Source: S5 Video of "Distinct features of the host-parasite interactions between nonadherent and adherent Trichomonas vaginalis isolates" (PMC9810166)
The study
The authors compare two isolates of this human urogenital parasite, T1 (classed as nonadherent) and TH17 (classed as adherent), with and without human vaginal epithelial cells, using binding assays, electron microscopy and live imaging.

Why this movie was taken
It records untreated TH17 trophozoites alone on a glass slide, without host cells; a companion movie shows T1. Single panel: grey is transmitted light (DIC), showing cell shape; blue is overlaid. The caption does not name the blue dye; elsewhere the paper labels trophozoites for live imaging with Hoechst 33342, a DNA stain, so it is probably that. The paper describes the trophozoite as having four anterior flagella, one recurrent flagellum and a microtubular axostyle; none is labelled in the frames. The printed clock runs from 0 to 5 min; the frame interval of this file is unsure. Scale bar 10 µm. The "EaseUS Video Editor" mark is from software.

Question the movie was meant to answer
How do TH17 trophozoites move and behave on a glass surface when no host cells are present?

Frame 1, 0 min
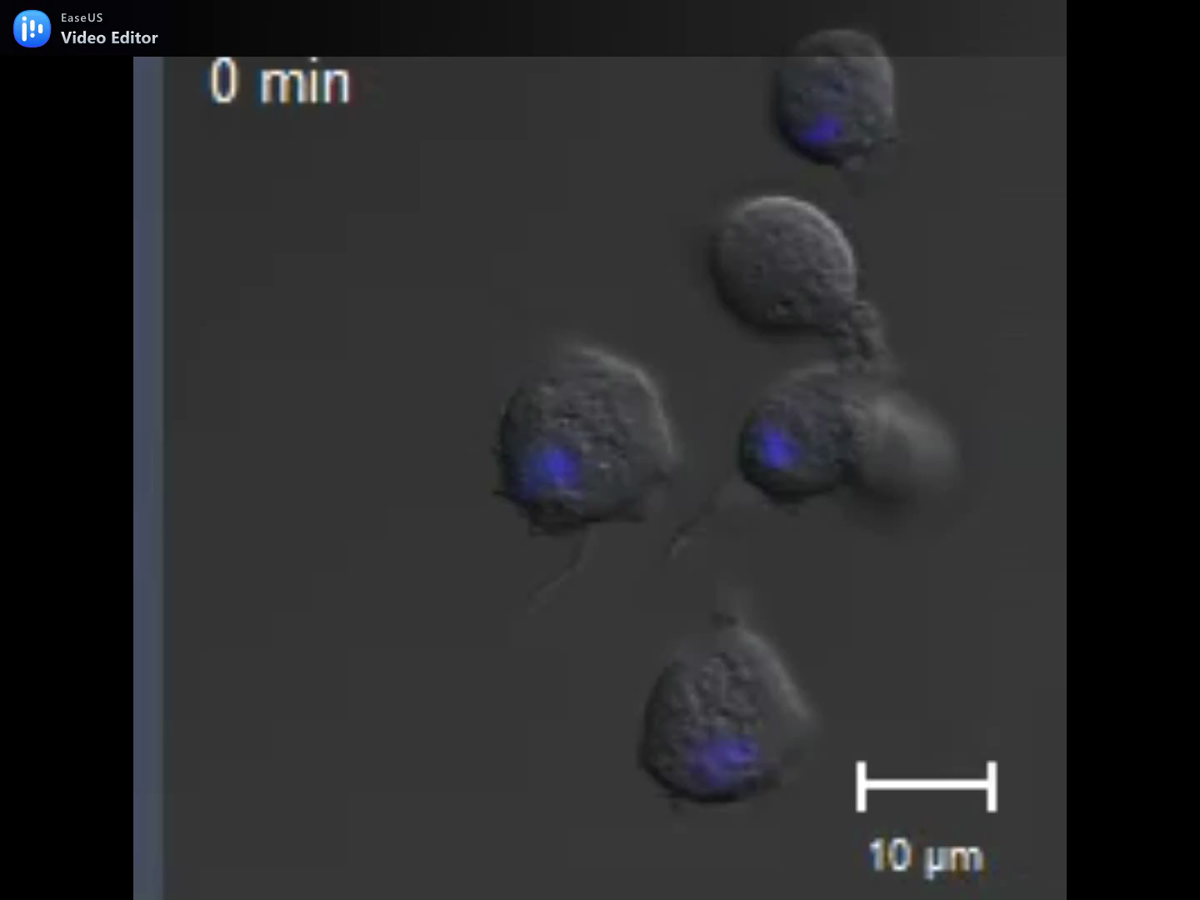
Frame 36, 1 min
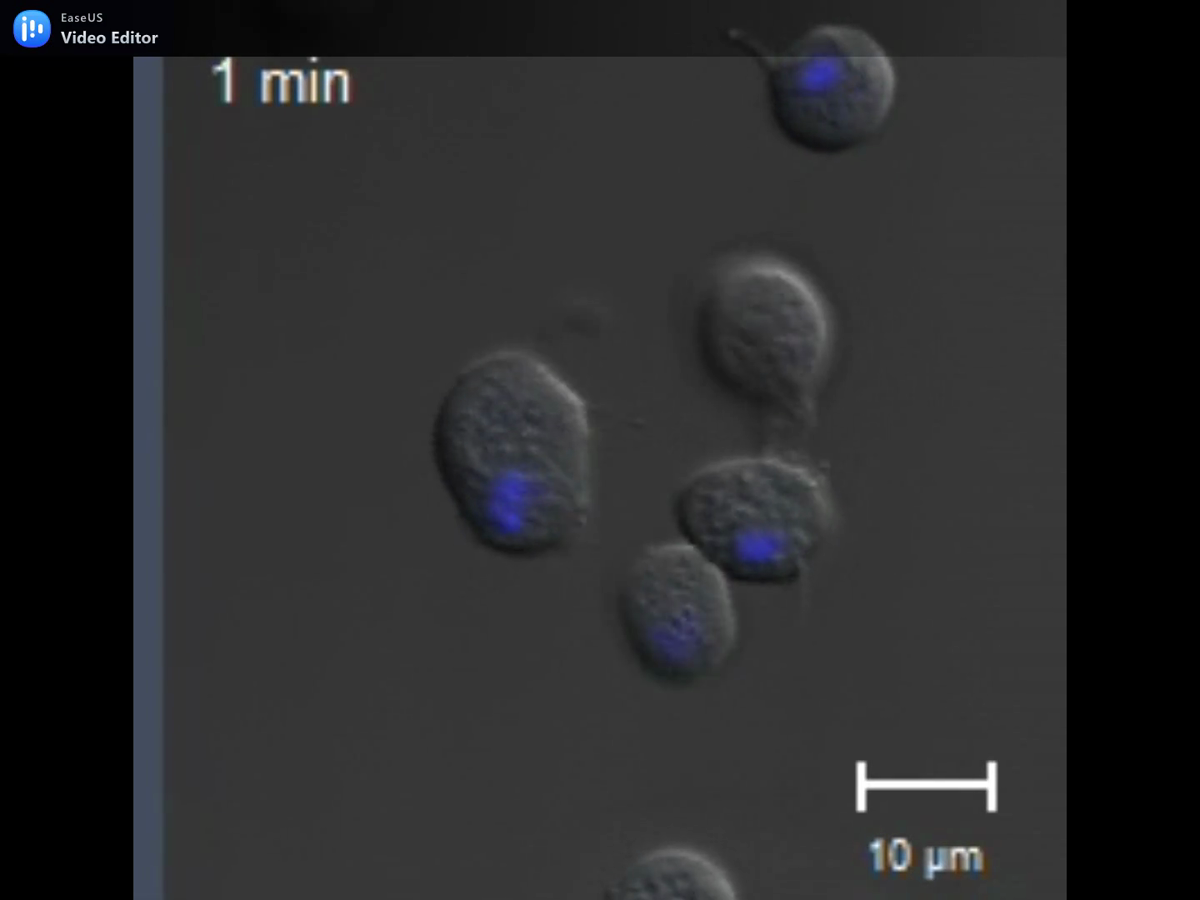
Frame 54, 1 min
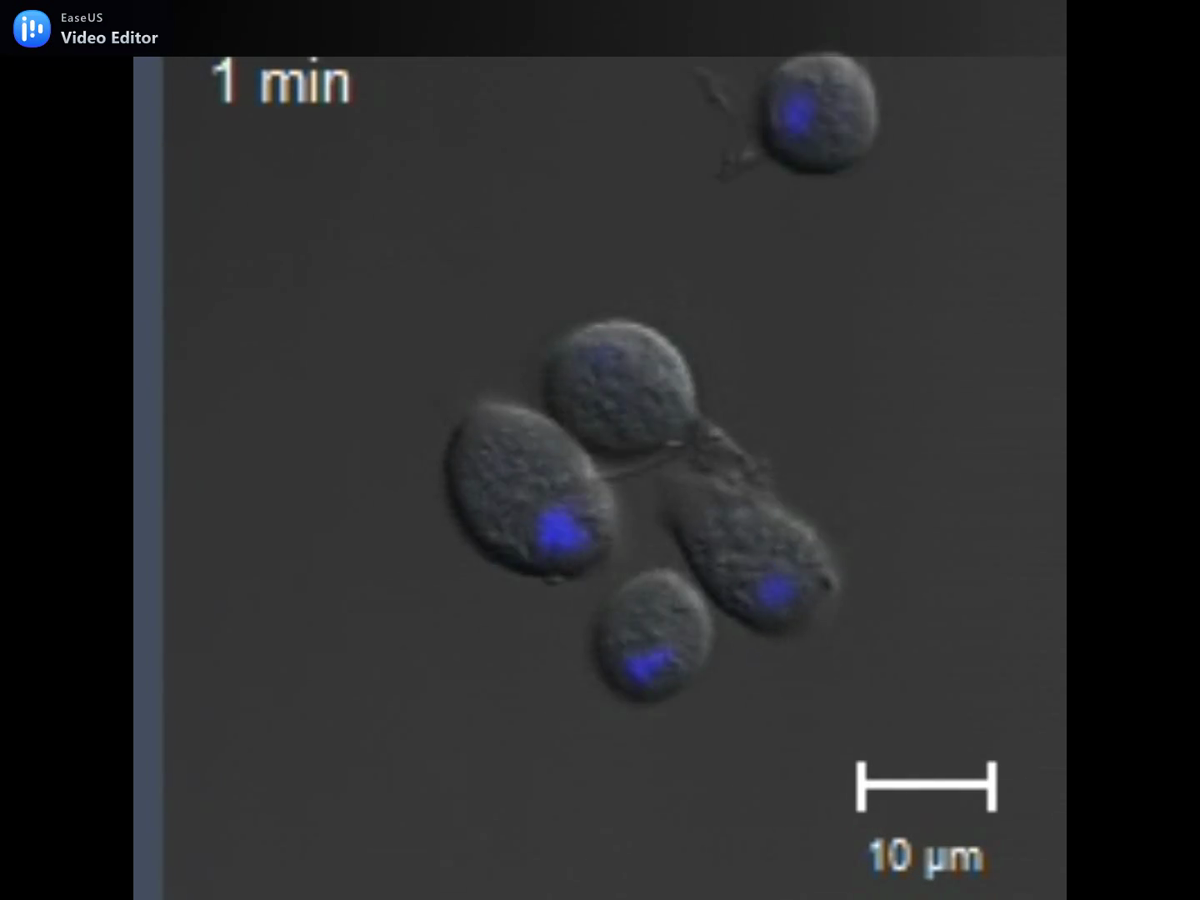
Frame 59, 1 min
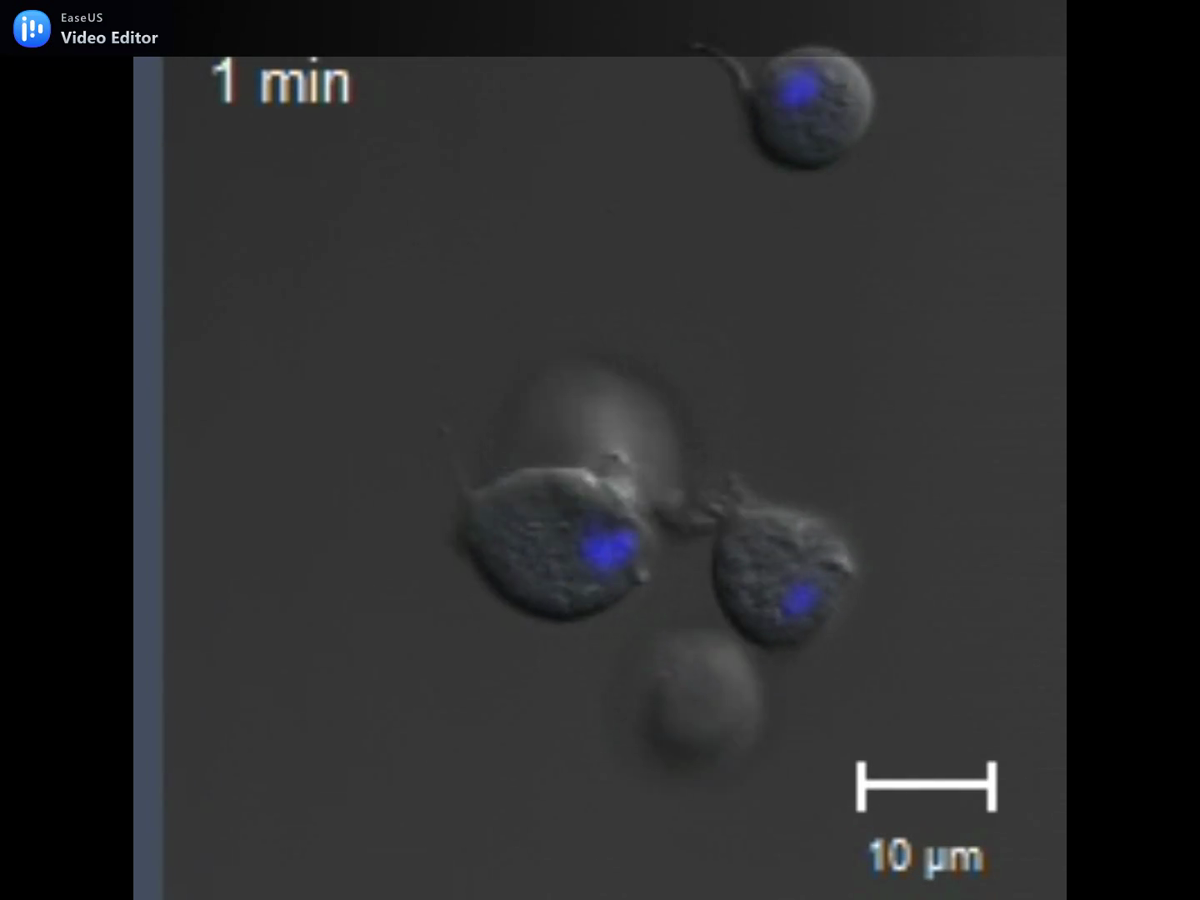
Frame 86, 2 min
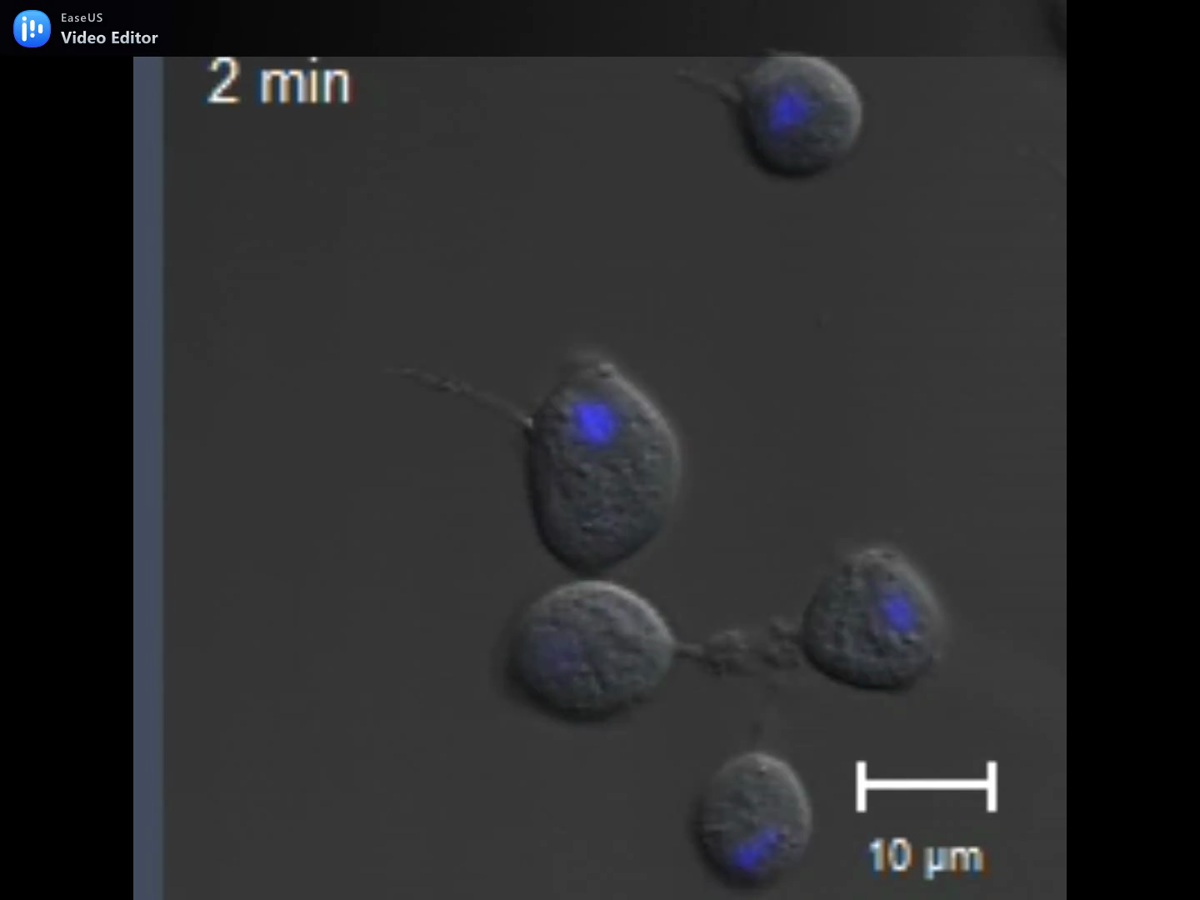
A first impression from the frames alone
One-handed turning: the largest cell's nuclear end rotates about two and a half times in the same sense. Seen in frames: read in order, the nucleus sits low (1-46), right (59-61), top (69-86), left (92-115), low (122-137), right (153-160), top (168-183), left (191-206), low (209-236), right (251-259), then top again (267). As displayed this is always counterclockwise, and no reversal appears in the sampled frames. The top position recurs near frames 77, 176 and 267, so one turn takes roughly 90-100 frames, a little under 2 min by the printed clock. Although the cell advances several micrometres in most intervals, it ends only about 8 µm from where it began. The notes treated each turn as a separate steering event. Inference: creeping on bare glass is chiral and confines this cell to looping local search. This is one cell, and true handedness depends on whether the optics mirror the image.

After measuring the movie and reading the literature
One parasite keeps circling one way on glass
One freely crawling parasite (1 of 1 that could be followed throughout) turned counterclockwise as displayed for about two and a half circles in five minutes; the paper already says such cells move roughly in circles, and whether other cells share the direction is untested.

What cannot be concluded comes first. The claim that creeping on glass is chiral in TH17 needs many isolated cells of known optical orientation. This movie offers one. That test could not be run, and the claim is not kept.

What is seen: in 1 of 1 free cell that could be followed throughout, the nuclear end rotated 874 degrees, or 2.43 turns, counterclockwise as displayed. The file has 160 distinct images, about 1.94 s apart, and all were tracked. All 15 non-overlapping 19-second blocks go the same way, and the nucleus track alone gives 933 degrees. At finer scale there is noise: 32 of 159 single steps and 2 of 31 five-image blocks run clockwise. The first reader's period, just under two minutes, holds. In roughly the first 35 seconds the cell hardly turned.

The cell mostly travels nuclear end first, covering 87 um for 8 um net. Over frames 131-243, with no contact seen, it turned 384 degrees at about the rate found around contact, so neighbours are not the sole cause. They may have started the turning. In the cell's own frame, flagellar signal is more often on the inner side of the turn: 77 frames against 33, of 119. In the earliest window the count is 5 against 4, so the asymmetry is clear only later. Whether off-axis flagella cause the circling is untested.

Five cells in this movie were examined. The free cell turned counterclockwise; a linked cell turned about 194 degrees the same way but was tethered; three were unresolved or showed no steady turn. In S4 the single T1 cell flips once and then holds its orientation, judged by eye. The other four movies opened were not measured. Persistence in one individual explains everything without shared handedness, and a mirrored display would reverse the sense.

The source paper already says, of this movie, that TH17 cells 'zigzagged and swerved more or less in a circle', and Fig 7 plots slow, confined tracks. Fig 5 shows one still. Direction, constancy, period and flagellar side were not found in the passages and figures read. Elsewhere, trichomonad motion is likened to run-and-tumble, and Leishmania shows a fixed polarity of its asymmetric beat. What remains new is a quantified constant sense in one cell: real, modest, and a starting point for a test on many.

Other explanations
1. Individual persistence, no shared handedness: fits everything; part of the default reading. 2. Handedness shared by TH17 cells (about 10%): 2 of 5 cells in S5 turned ccw, one of them tethered; 3 of 5 do not support it. The top cell's steps (73 ccw, 44 cw, R 0.26) spread over the whole circle and alias; the right-hand cell's automatic angle gave +74 deg net but with failed outlines, and its tiles show no steady turn; the lower-left gave +16 deg from 8 of 34 images, unusable. 3. Neighbours push it: not the sole cause, 4.0 deg/s around contact with the linked cell versus 3.1 free. Contact may have started the fast turning, and I cannot exclude it: a small cell also touches it within the slow early frames. 4. Sampling alias: rejected for this cell, mean about 5.6 deg per image. 5. Stage rotation: unlikely, other cells do not rotate together. 6. Fluid swirl: not measured, not excluded. 7. Mirrored display: reverses the sense, not its constancy.

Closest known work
Nearest: PMC9810166, the source (opened): circling and confinement of TH17 on glass, same movie. Left as new: constancy of one sense, rate and period, and flagellar side, in 1 cell. PMC10434240 (opened): same isolates, amoeboid versus axonemal motility; returned passages mention no turn direction. PMC8630684 (opened): likens trichomonad flagellar motion to run-and-tumble, citing Lenaghan 2014 (not read); differs from steady turning. PMC7595685 (opened): Leishmania's asymmetric beat has a fixed polarisation, and sperm are noted to tend to turn in one direction; same idea, other organisms, demonstrated there and not here. PMC4438609 (abstract only): bacteria circle near surfaces. PMC5308837 (abstract only): chiral shape in trypanosome swimming.

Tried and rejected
Full-resolution tracking failed (out of memory; no output); half resolution worked. Top cell: first outline clipped, second looked in the wrong window, both discarded; third is weak, early circles misfit, sign unresolved. Lower-left cell unusable, right-hand cell outlines merge with a neighbour. Rejected as sole explanation for the main cell: aliasing, pushing by neighbours. My earlier wording that the slow phase preceded all contact was wrong: a small cell already touches it there. Two searches were mostly off topic. No calls remained for further cells or figures.

